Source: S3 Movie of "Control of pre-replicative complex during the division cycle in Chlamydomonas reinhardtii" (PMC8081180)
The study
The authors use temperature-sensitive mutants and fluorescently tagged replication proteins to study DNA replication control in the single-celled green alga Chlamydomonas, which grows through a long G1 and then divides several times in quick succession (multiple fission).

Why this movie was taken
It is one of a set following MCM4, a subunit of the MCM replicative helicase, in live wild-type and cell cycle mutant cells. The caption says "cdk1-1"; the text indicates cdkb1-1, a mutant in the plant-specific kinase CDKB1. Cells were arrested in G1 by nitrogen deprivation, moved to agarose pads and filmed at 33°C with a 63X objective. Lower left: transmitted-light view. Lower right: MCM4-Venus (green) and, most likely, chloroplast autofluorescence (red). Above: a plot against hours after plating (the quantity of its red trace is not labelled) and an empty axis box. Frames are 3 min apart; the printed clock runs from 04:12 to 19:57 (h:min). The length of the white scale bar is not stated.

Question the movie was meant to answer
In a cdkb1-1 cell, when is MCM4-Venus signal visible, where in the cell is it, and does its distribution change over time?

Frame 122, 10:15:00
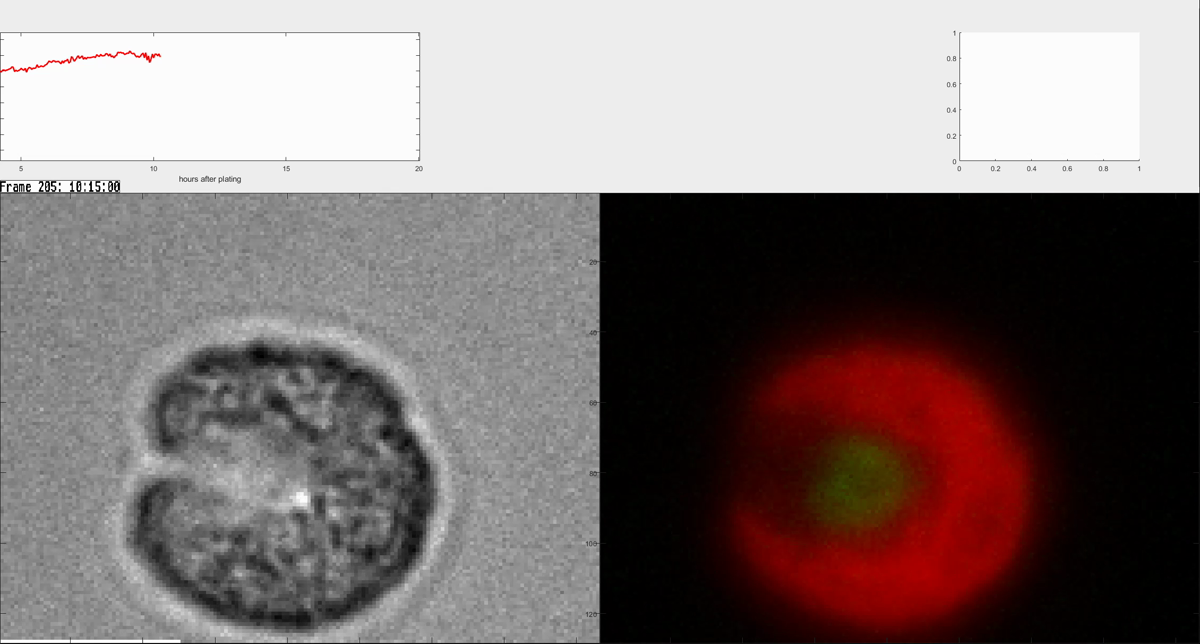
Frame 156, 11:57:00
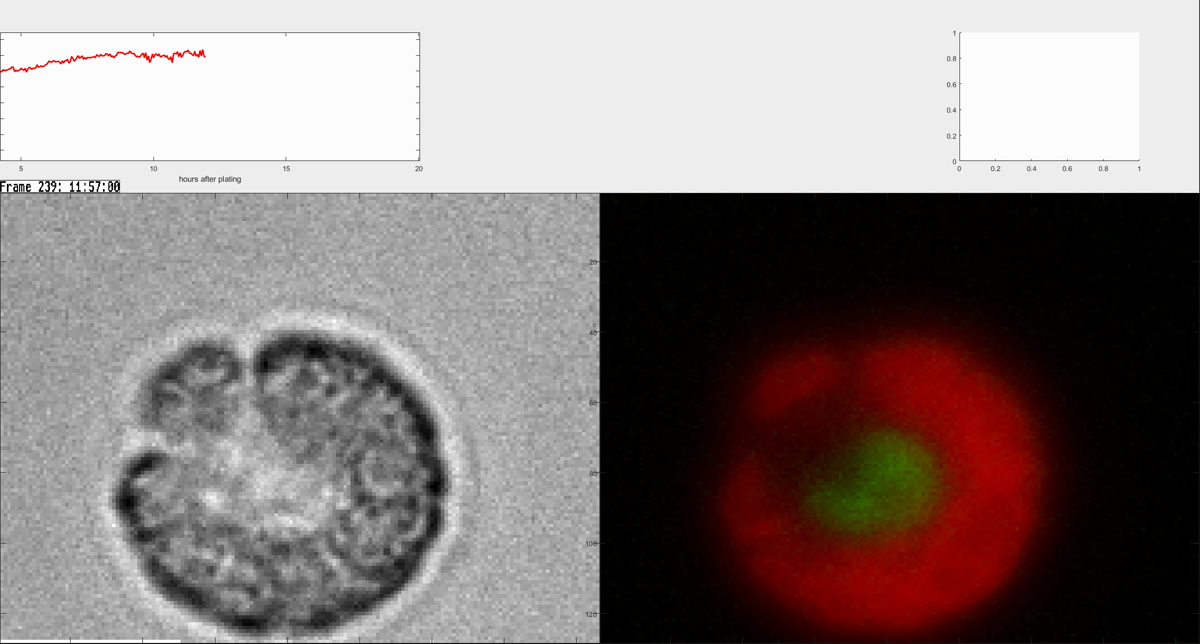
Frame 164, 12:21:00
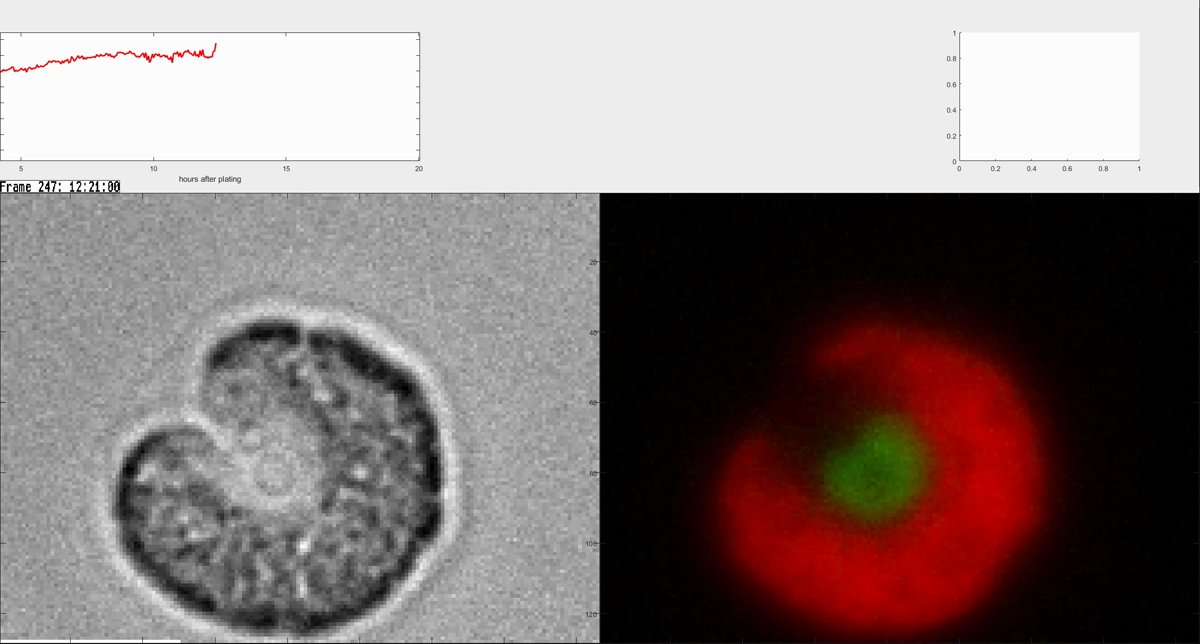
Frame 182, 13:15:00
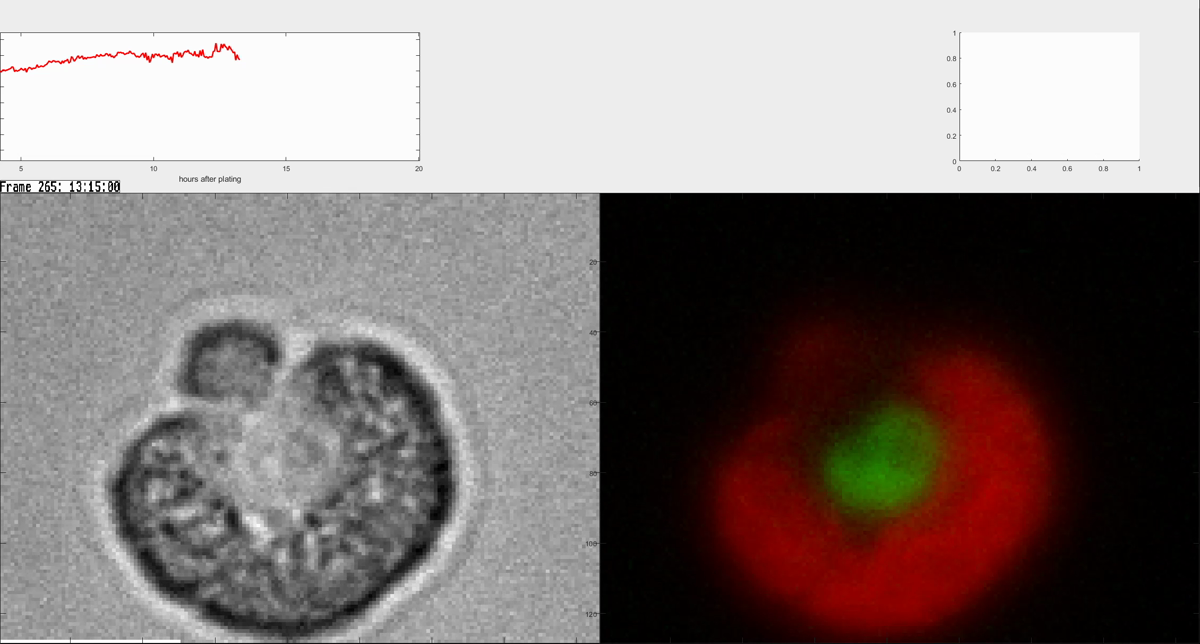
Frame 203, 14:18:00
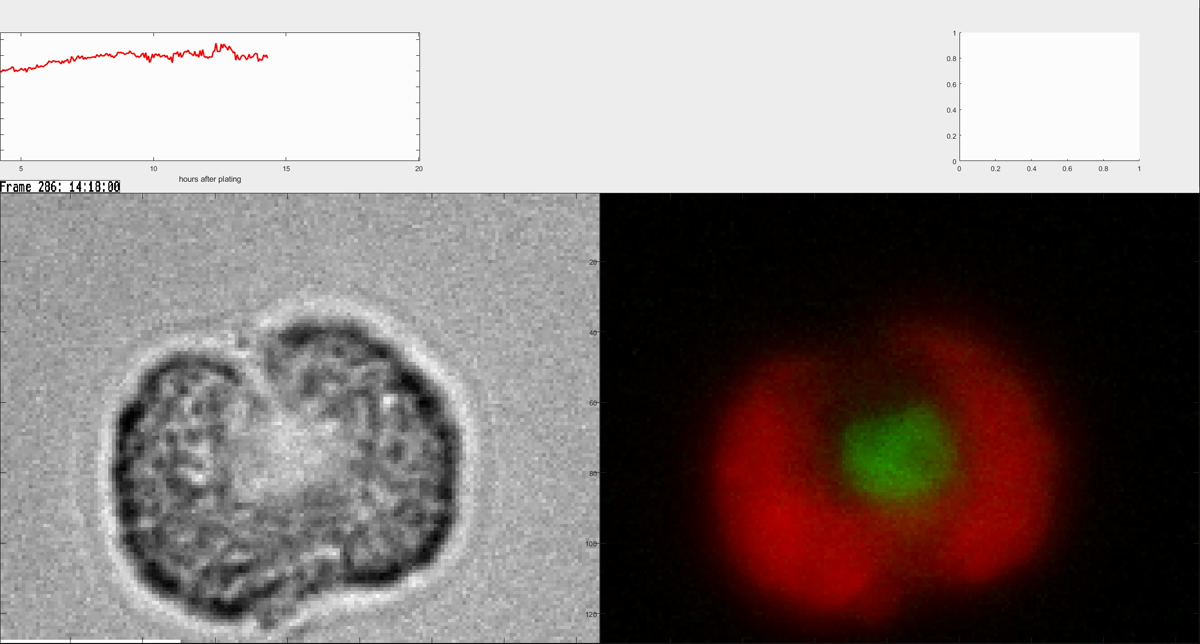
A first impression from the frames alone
Furrow-like notches form and retreat at several sites around an undivided nucleus. The frames show an apical notch at 09:36, a second one by 11:57, a basal one facing the apical cleft at 14:18 and a flank notch from about 17:30. None completes a cut, and the apical cleft closes after hours. MCM4 stays in one patch throughout. Established knowledge, as cited in the notes: loss of the CDKB1 partner CYCB1 gives an aberrant partial furrow. Inference: furrow initiation may be repeatedly licensed without mitosis, while stabilisation or site selection needs a spindle- or nucleus-derived cue. Changing sites suggest more than one stalled furrow, although turning could bring different parts of one furrow into view.

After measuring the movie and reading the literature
A stalled division furrow seen from changing angles
One algal cell lacking a mitotic kinase makes a division groove that never finishes, and the apparently new grooves can mostly be read as parts of the same stalled groove coming into view as the cell turns, although one may be a real second branch.

First the limits: this is one cell in one focal plane, with no z-stack and no furrow marker, so turning cannot be tested directly, and no cause can be tested at all.

Chlamydomonas normally cleaves fast: in the wild-type movie the first furrow finishes within a few 3-min frames and each half carries an MCM4 patch. The cdkb1-1 cell keeps one MCM4 patch in every sampled frame after the signal appears, while a groove opens at its anterior mouth and never cuts through. That part of the finding is right, but before about frame 108 much of the 'notch' is the opening of the chloroplast cup.

The claim that furrows start again and again at new sites is not supported. A second notch appears at frame 155, about 55 degrees from the apical cleft. From 161 to 164 both swing together, cleft 161 to 138 degrees and second notch 100 to 80. It then disappears, and when the cleft swings back at 179-186 it returns 49-65 degrees away. That is one return in one cell, and it fits a lasting structure turning through the focal plane. Its loss and return, and the basal notch at 202-205, fall at poor frame-to-frame matches, as turning predicts. The flank notch from about 262 lies beside a small dark body that sat at the basal notch, so base and flank are probably one site, although the body might slide.

Two results go against a single furrow. The first appearance of the second notch, at 155, came with an ordinary frame match (37th percentile) and an unmoved cleft. The flank notch also lacks a marked change of view (17th-22nd percentile). A real second branch is therefore quite possible; at 181-183 it nearly isolates a lobe without MCM4.

The retreat is real in outline: a pale edge gradually spans the mouth, then the cell becomes round in one 3-min step at frame 259. The chloroplast gap stays open, so swelling is as good a reading as furrow regression. Partial notches that later vanish were also seen by eye in the three other mutant movies opened, one cell each.

The source paper uses this movie for stable nuclear MCM4 and shows the cleft in Fig 6D without comment. PMC9448001 describes the cycb1 'notch' at the anterior microtubule focus that does not extend. The core phenomenon is known; what is left is the time course of one cell.

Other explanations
1) Two furrow initiations or one later branch: the apical furrow, then a real second one at about 11:54, both stalled, plus turning that explains its loss and return: about 28%. For: first appearance at frame 155 with cleft angle unchanged and ordinary frame match (37th percentile); lobe almost separated at 181-183 without green. Against: single plane. Fixed spacing fits this rival too; it excludes fresh furrowing at 179, not a real start at 155.
2) Repeated licensing at many changing sites (first reader): about 5%. For: four apparent positions. Against: co-rotation and return at similar spacing, basal notch at turning, no repeat seen in S4.
3) Non-furrow shape change (chloroplast mouth, swelling, shedding, ill health) as the whole explanation: about 7%. It does contribute: early mouth is chloroplast opening; one-step rounding and altered texture look like swelling.
4) Duplicate frames or display artefact: rejected; no duplicates, and notches show in brightfield and red channel.

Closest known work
PMC9448001 (Pecani et al. 2022; opened) is the nearest: arrested cycb1 cells form an initial indentation, 'the notch', at the anterior EB1 focus, but no EB1 line extends inwards; it recalls an aberrant partial furrow in cycb1-5, and reports aberrant cytokinesis around one large nucleus in esp1. Same: partial anterior indentation when CYCB1/CDKB1 is lost and no spindle forms. Differs: cycb1 with a microtubule marker; the passages read do not mention a second notch, its return, or loss of the notch. Left as new: only the time course in one cdkb1-1 cell, a second notch about 55 deg away and later rounding.
PMC8081180 (source, opened): same cell, notch not described.
Earlier papers I recalled as the notch and partial-furrow sources could not be opened at the ids I tried, so they may already contain this.
PMC7349700 and PMC9016623 (abstracts only): unilateral furrows in multinucleate Dictyostelium, with many nuclei and asters.

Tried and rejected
A halo-based outer contour gave spurious notches where the cell touches the lower image edge and leaked at the mouth; not used. The dark-rim kymograph follows the chloroplast-lined edge and keeps reporting a mouth after the true outline has closed. Peak windows overlap when the cleft is near 112 deg; those entries were discarded. Frame-to-frame correlation is only a proxy for turning, also falls with refocusing, and does not mark frame 155, so the idea that every notch appears through turning was dropped. The moving dark body was not tracked numerically.

